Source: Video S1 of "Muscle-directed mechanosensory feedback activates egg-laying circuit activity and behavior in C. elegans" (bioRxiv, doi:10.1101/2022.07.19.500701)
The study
The authors inject liquid into the gonad of immobilised adult C. elegans hermaphrodites to mimic the pressure and stretch of germline activity and egg accumulation, and test how the cells of the egg-laying circuit and egg laying respond.

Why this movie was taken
It makes the injected liquid visible while the vulval muscles are recorded. One wild-type animal carrying the vulval muscle calcium reporter lies in halocarbon oil on an agarose pad, with a glass needle inserted into the gonad. Single panel: fluorescence over brightfield. Green is GCaMP5 in the vulval muscles (brighter when calcium rises). Magenta is bromophenol blue in the injection buffer; mCherry co-expressed in the vulval muscles passes the same filter, so some magenta there may not be dye. Traces drawn during the movie show vulval muscle (vm) calcium in green and injected volume (dye signal) in magenta. Recordings were made at 20 frames per second; playback speed, injection time and scale are not given.

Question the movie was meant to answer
Does vulval muscle calcium change when liquid is injected into the gonad, how does any change relate in time to the spread of the liquid, and does egg release change?

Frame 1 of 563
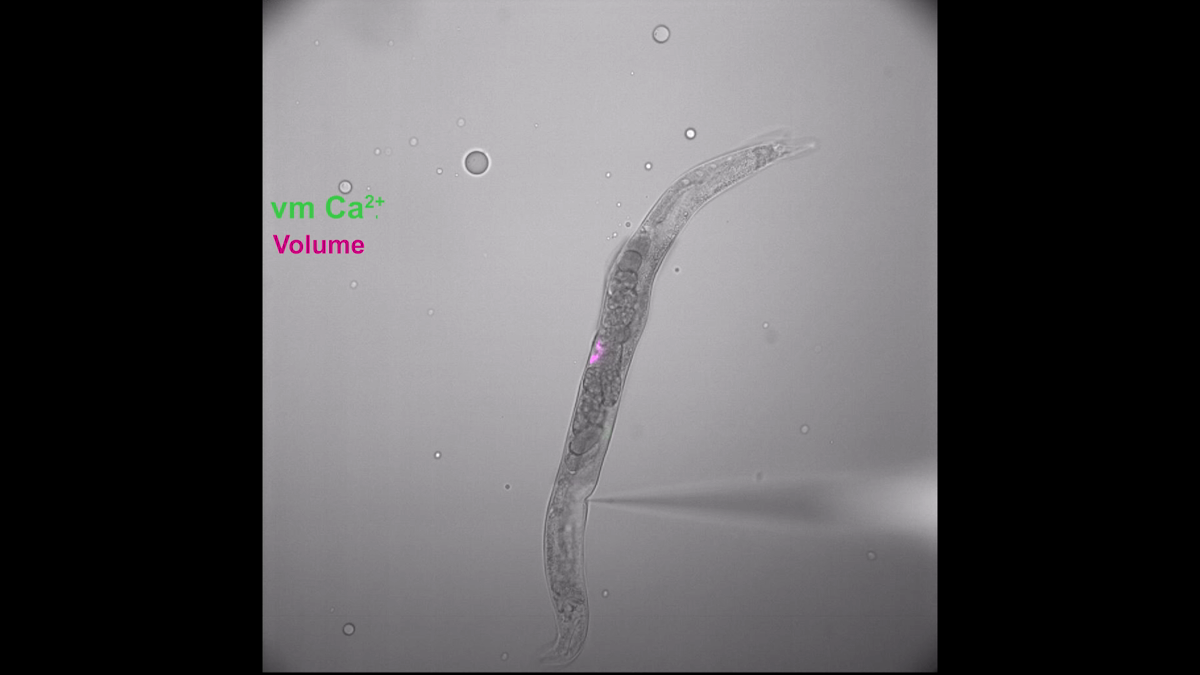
The adult hermaphrodite stores fertilised eggs in a uterus that opens midbody at the vulva. Oocytes from two gonad arms pass through a spermatheca at each end of the uterus, are fertilised, and accumulate as embryos. From other work, HSN and VC motor neurons and the vulval muscles form the egg-laying circuit: calcium rises in the muscles drive contraction, weak twitches leave the vulva closed, and full coordinated contractions open it and expel eggs. Egg accumulation is known to promote this active state, probably in part through stretch; injecting liquid tests whether pressure alone can trigger it.

Here the uterus is already loaded, with embryos packed on both sides of the vulva, many divided into several cells, and smoother, probably younger eggs or oocytes toward the ends. The needle presses into the body wall over one gonad arm, well away from the vulva. The vulval muscles appear quiet: GCaMP5 shows no obvious signal there, while their mCherry marks them at the vulva. That patch is therefore probably muscle label, not dye, since no dye is visible around the needle tip. No liquid has detectably entered and no egg lies outside the vulva, so this is the resting baseline.

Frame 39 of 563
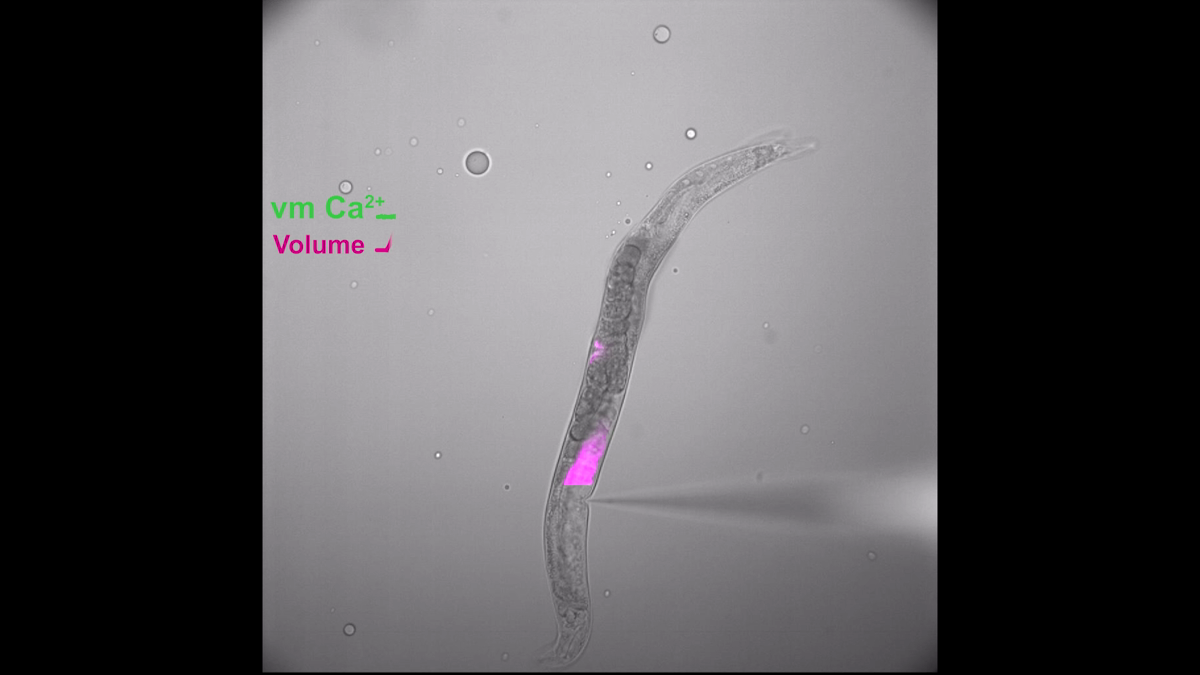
The injected liquid is now filling the gonad arm and loading the egg-laying system mechanically, but the vulval muscles have not yet answered. Bromophenol blue first appears near the needle after an initial quiet stretch, then advances quickly toward midbody along the side opposite the vulva, probably through the reflexed distal arm, while the volume trace turns steeply upward. Its straight edge on the needle side is probably the limit of the fluorescence view, so liquid may also have spread the other way.

Embryos on the needle side shift toward the vulva and crowd into the space beside it, so pressure reaches the uterus before dye does. The vulval muscles' mCherry patch shrinks and changes shape, most likely because they are pushed or tilted by these embryos; mCherry does not report calcium. GCaMP5 stays flat and no egg emerges, so this early displacement alone has not triggered a detectable response. The patch's separation from the dye supports its identity as muscle.

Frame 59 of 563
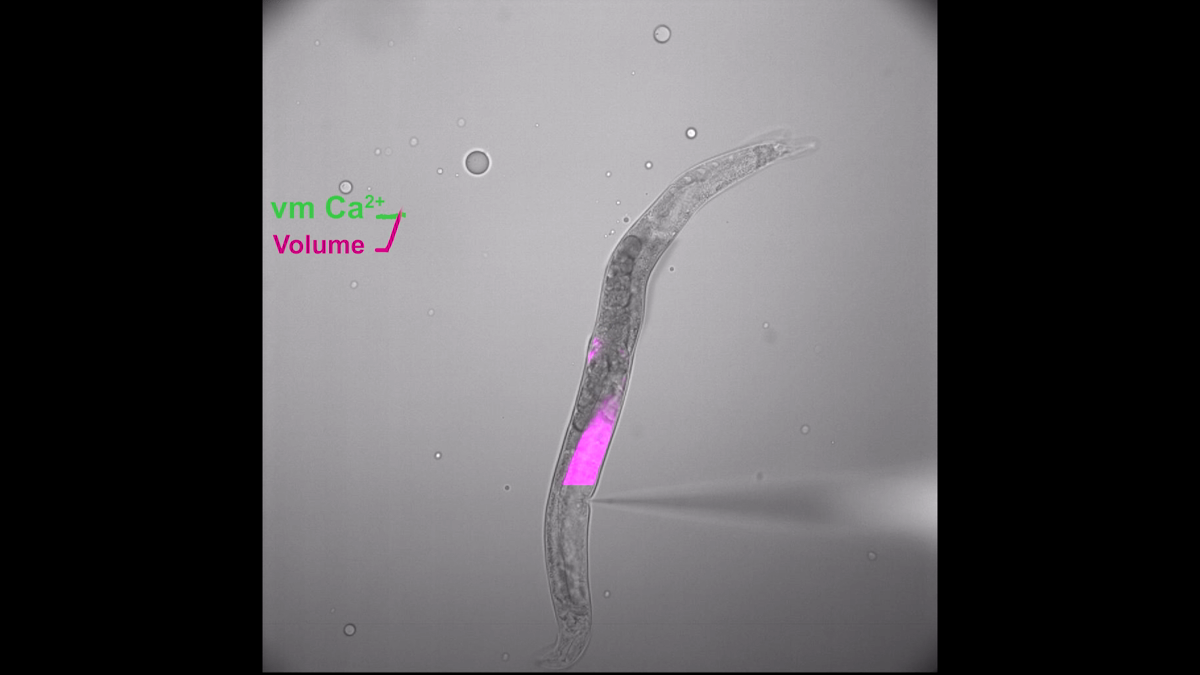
The gonad and uterus are still taking up load, and the vulval muscles are still holding back. Bromophenol blue keeps advancing toward midbody as a wedge along the side opposite the vulva, and the volume trace climbs steadily. At the end of the interval, faint dye appears ahead of the main front, reaching about the level of the vulva on the opposite side. Liquid is therefore probably threading through the narrow space beside the packed uterus, perhaps within the distal arm, rather than clearly entering between the embryos.

The needle-side embryos are squeezed against the ventral wall and pushed further toward the vulva, where the body wall now bulges slightly around the muscles' mCherry patch. This outward displacement looks passive, because GCaMP5 shows no clear rise and its trace remains essentially flat. No egg has come out. Several steps of filling have thus passed without detectable muscle calcium, suggesting that the muscles need more stretch, or time for a response to build.

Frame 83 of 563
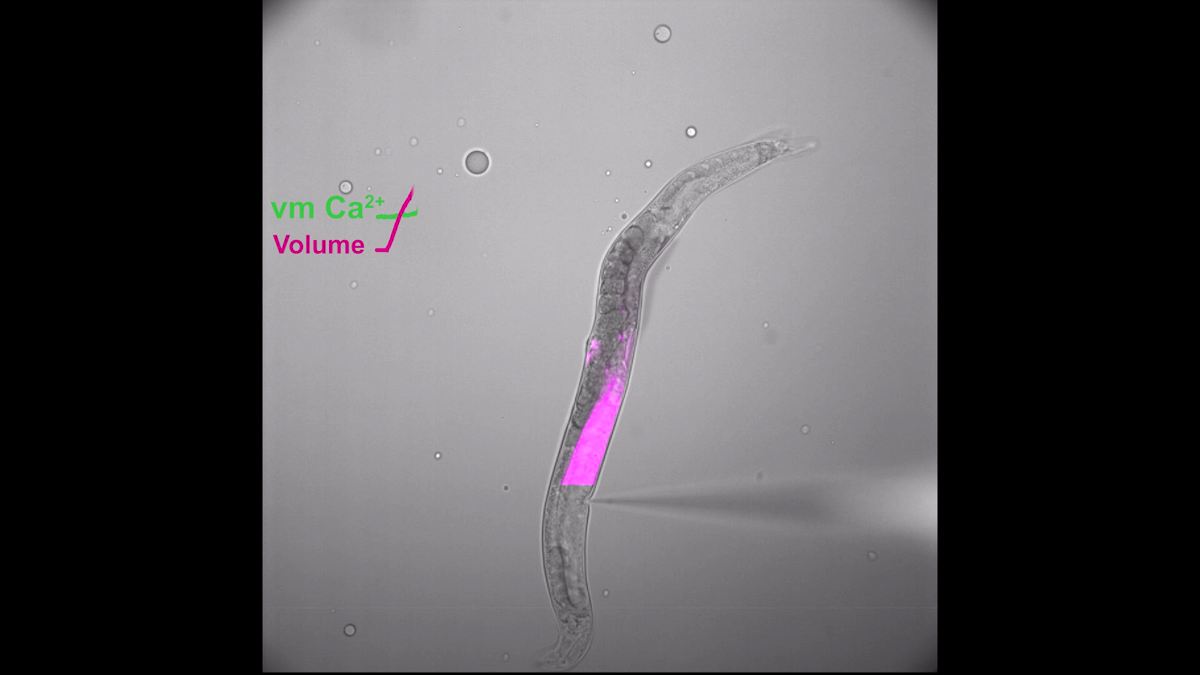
The injected liquid now gets past midbody, so the load is no longer confined to the needle-side half of the system. Bromophenol blue first threads along the side opposite the vulva, then shows up in small pockets against the embryos beyond it, and finally as a faint continuous streak, while the dense front behind follows more slowly. Because each gonad arm normally stays on its own side of midbody, this favours flow through the uterine lumen, around the embryos, over my earlier suggestion of the distal arm; leakage into the body cavity remains possible.

The embryos beyond the vulva shift away from the needle and line up along the ventral wall, as expected if liquid is opening a channel beside them. The volume trace still climbs, a little less steeply. The vulval muscles show no clear GCaMP5 signal. Their calcium trace tips up only slightly at the end, which could be an early rise or drift. No egg is released.

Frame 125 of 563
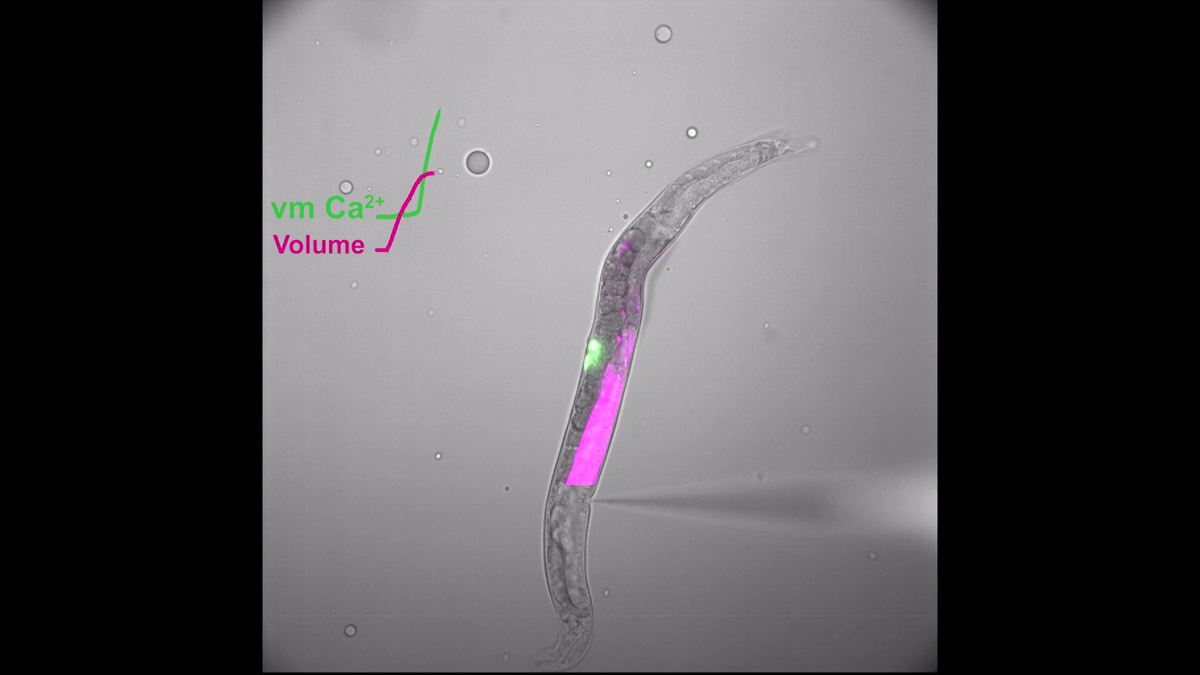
The vulval muscles have now answered the load with a strong calcium rise. GCaMP5 appears first in the part of the muscle group farther from the needle, then spreads through the needle-side part until the whole group is bright, so the slight upturn I noted before was probably the foot of this rise. The steepest increase begins while volume is still climbing, and calcium keeps rising as the volume trace levels off. That lag fits a stretch threshold, or excitation building through HSN, VC or the muscles themselves; this movie cannot separate these.

Recruitment of the whole group, without relaxation, looks more like a sustained active state than a brief twitch. The vulval bulge flattens, probably as the muscles contract. Bromophenol blue now tints the spaces around embryos to the far end of the uterus, strengthening the case for luminal flow. Still no egg has emerged, so high calcium has not yet led to release.

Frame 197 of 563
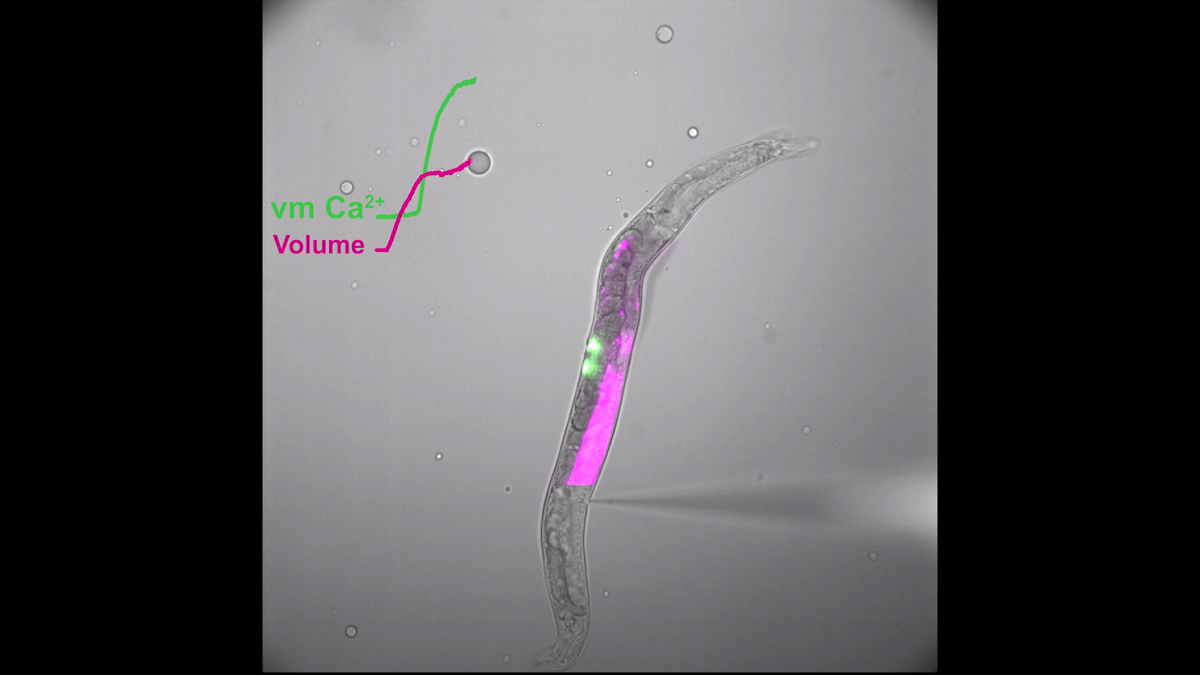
The vulval muscles are now holding a high-calcium state across the whole group instead of relaxing as they would after a twitch. GCaMP5 rises more and more slowly and nears a plateau (reporter saturation could add to the flattening), and its needle-side part, which responded last, is now at least as bright as the other. The single bright patch separates into two lobes along the body, most likely the anterior and posterior muscles on either side of the vulva. A darker gap opens between them, as expected if each set shortens away from the slit and begins to part the lips, although an open vulva is not resolved.

The volume trace pauses, then creeps up again. Bromophenol blue strengthens in the crevices between embryos beyond the vulva, while the dense pool on the needle side stops growing. Much of the late gain may therefore be liquid already inside percolating through the uterus rather than fresh inflow. The stretch already built up probably still keeps the muscles excited. No egg has emerged: strong, shared calcium has still not produced release, perhaps because no embryo is yet aligned with the opening.

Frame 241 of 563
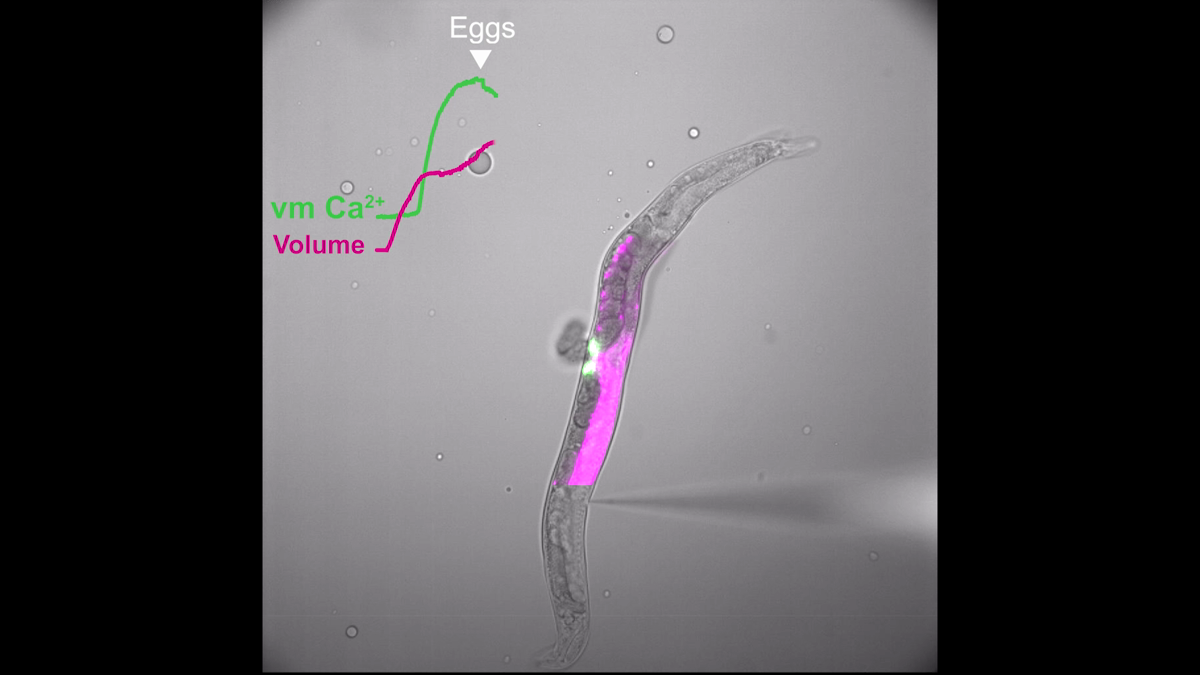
The egg-laying system has now crossed into release: the vulva opens and at least two embryos come out within about ten frames. One first bulges through the body wall beside the two GCaMP5 lobes, emerges by frame 205 and stays lodged against the opening; a second follows at frame 215, pushing the first outward. The first then swings back alongside the second, and both stay against the body. Release comes at the top of the calcium plateau, well after the steep rise. Sustained, shared contraction therefore probably opens the lips, while uterine pressure helps push the embryos through; in behaving animals too, the muscle transients that release eggs are several-fold larger than twitches (PMC5142809).

Bromophenol blue quickly fills the space inside the vulva that the embryos left, and brightens the crevices beyond it, firmly supporting flow through the uterus. This spread probably accounts for much of the rise in the volume trace. Vulval muscle calcium starts to fall just after the first embryo emerges, steps down further with the second and drifts lower, remaining far above baseline. Emptying may have relieved local stretch, though muscle shortening or movement could lower the signal too. The lobes draw closer, perhaps as the vulva narrows, but the muscles remain active.

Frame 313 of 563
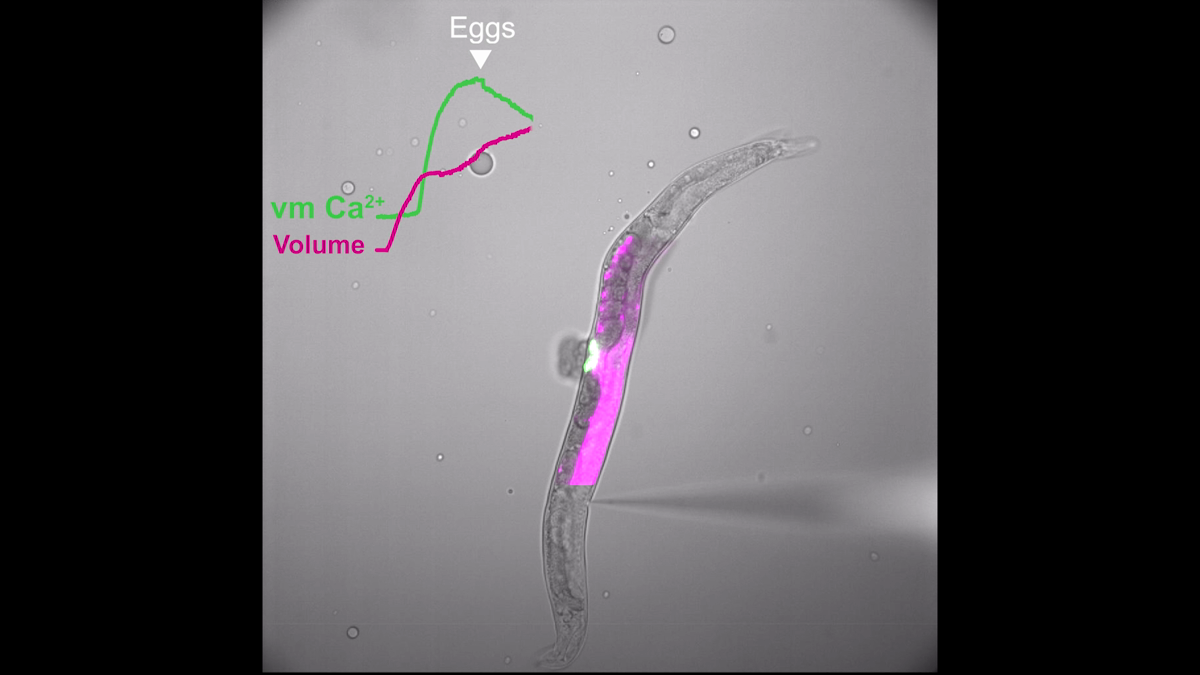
The vulval muscles are now winding down from the active state while the uterus remains loaded. Their calcium trace falls steadily to about three quarters of its peak rise, even as the volume trace keeps climbing at a slower rate. That trace follows dye in view, and the new dye lies mainly between embryos beyond the vulva while the needle-side pool stays level, so it may report redistribution more than fresh filling. Muscle calcium clearly does not follow the amount of dye in the uterus. Release may have relieved stretch near the vulva, stretch may no longer be building, or the muscles and their neurons may be adapting; from other work, uv1 cells provide inhibitory feedback as eggs pass (PMC5142809), though this movie does not report their activity. Bleaching or muscle movement could add to the decline.

The two GCaMP5 lobes draw together and, around frames 290–300, join into one elongated patch, consistent with the muscles relaxing and the vulva closing. The laid pair pivots flat against the body just before they join, which may reflect the closing lips or simply passive settling. No further embryo emerges, although several remain beside the opening, and no dyed droplet appears outside. Bromophenol blue also appears around embryos nearer the needle.

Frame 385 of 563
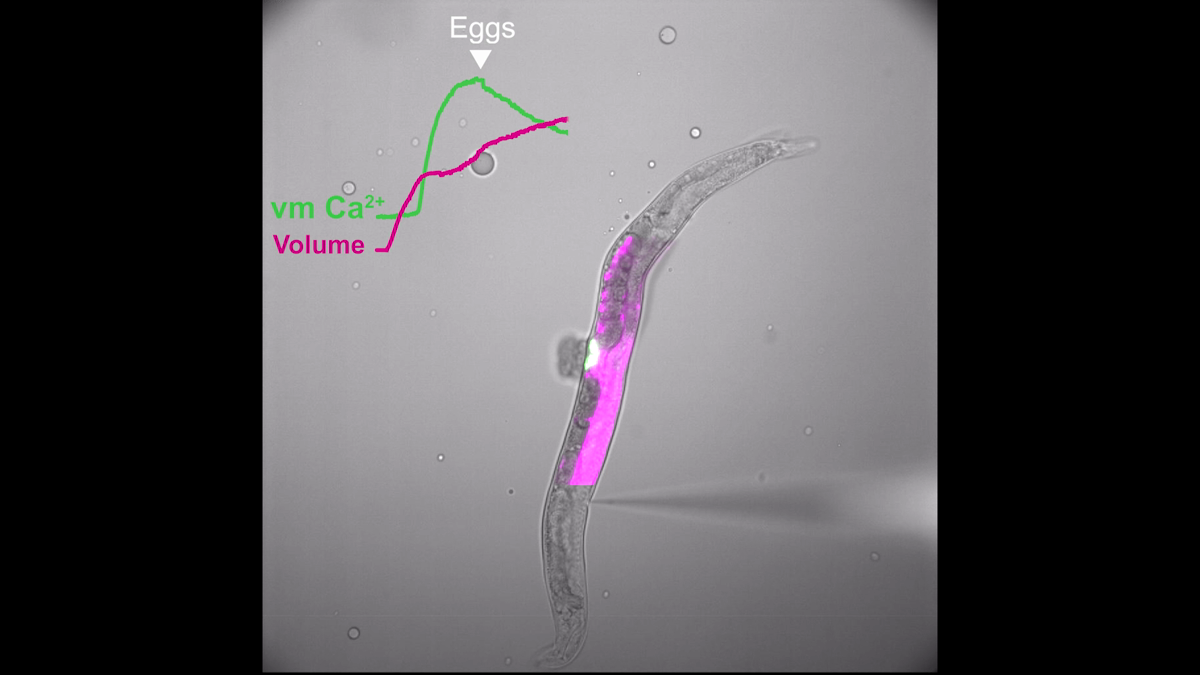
The vulval muscles keep relaxing, but more slowly. The GCaMP5 trace still drifts down, with a shallower slope and no plateau, to about three fifths of its peak rise, while the volume trace creeps upward. Their crossing has no biological meaning if the two are scaled separately, but their opposite directions strengthen the case that the amount of dyed liquid in the uterus does not set muscle calcium. The new dye still gathers mainly beyond the vulva, so the muscles may be meeting little fresh stretch. Retained load may maintain some excitation while adaptation, inhibition or local relief of stretch lowers it; slow calcium clearance or bleaching could also shape this tail.

The GCaMP5 patch becomes slightly more compact. Bromophenol blue now reaches into the gap between the muscles and the nearest needle-side embryo, which sits a little farther from the vulva, so liquid is probably seeping around that embryo rather than pushing it out. No further egg emerges and the laid pair stays in place: residual calcium in a loaded uterus is not sufficient for release here.

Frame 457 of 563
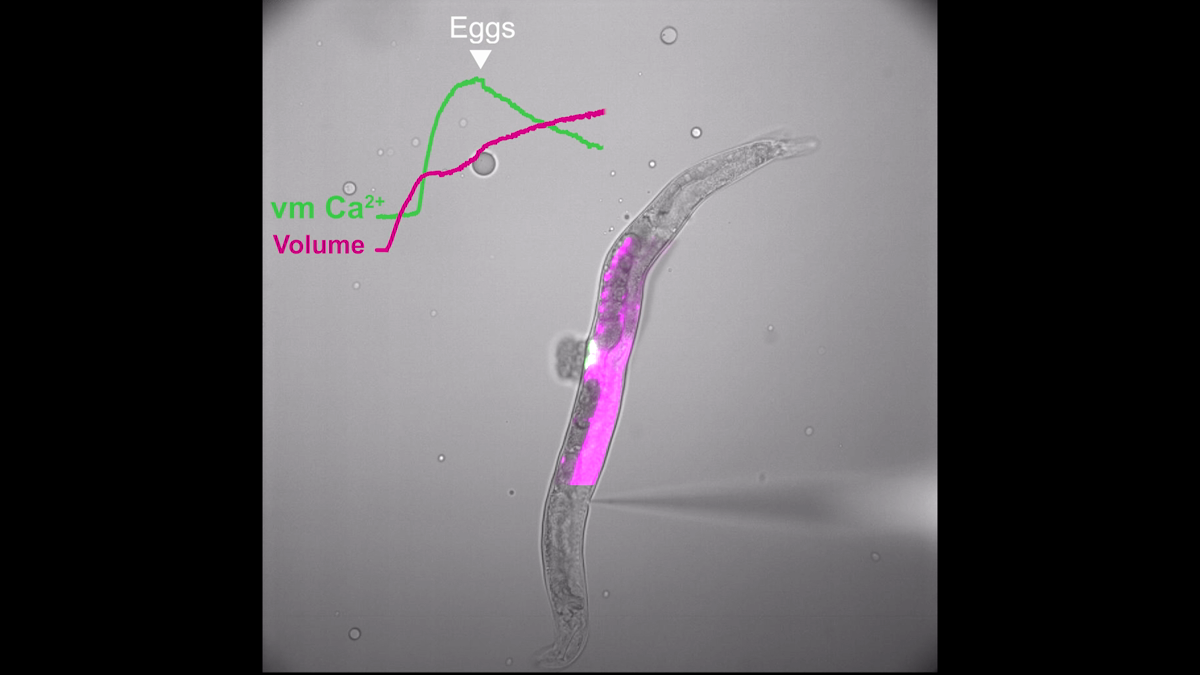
The vulval muscles keep drifting down from their active state without reaching a plateau. Their GCaMP5 trace falls at a slow rate, close to that of the previous interval, to roughly half of its peak rise above baseline. No new calcium rise interrupts the decline, and the muscle patch thins slightly, with dye taking over the edge nearest the needle-side embryo.

The volume trace still creeps upward, only a little more slowly than before, and bromophenol blue deepens modestly around the embryos beyond the vulva, while the needle-side pool stays level. The liquid-filled channel has therefore largely formed, and liquid seeping into the remaining crevices probably adds little fresh stretch. A muscle response that adapts, or that depends partly on how fast stretch changes, would fit this continued decline; inhibition and bleaching remain possible. The uterus still holds embryos on both sides of the vulva, yet none emerges, and the laid pair barely moves. Retained embryos and liquid are not restarting release.

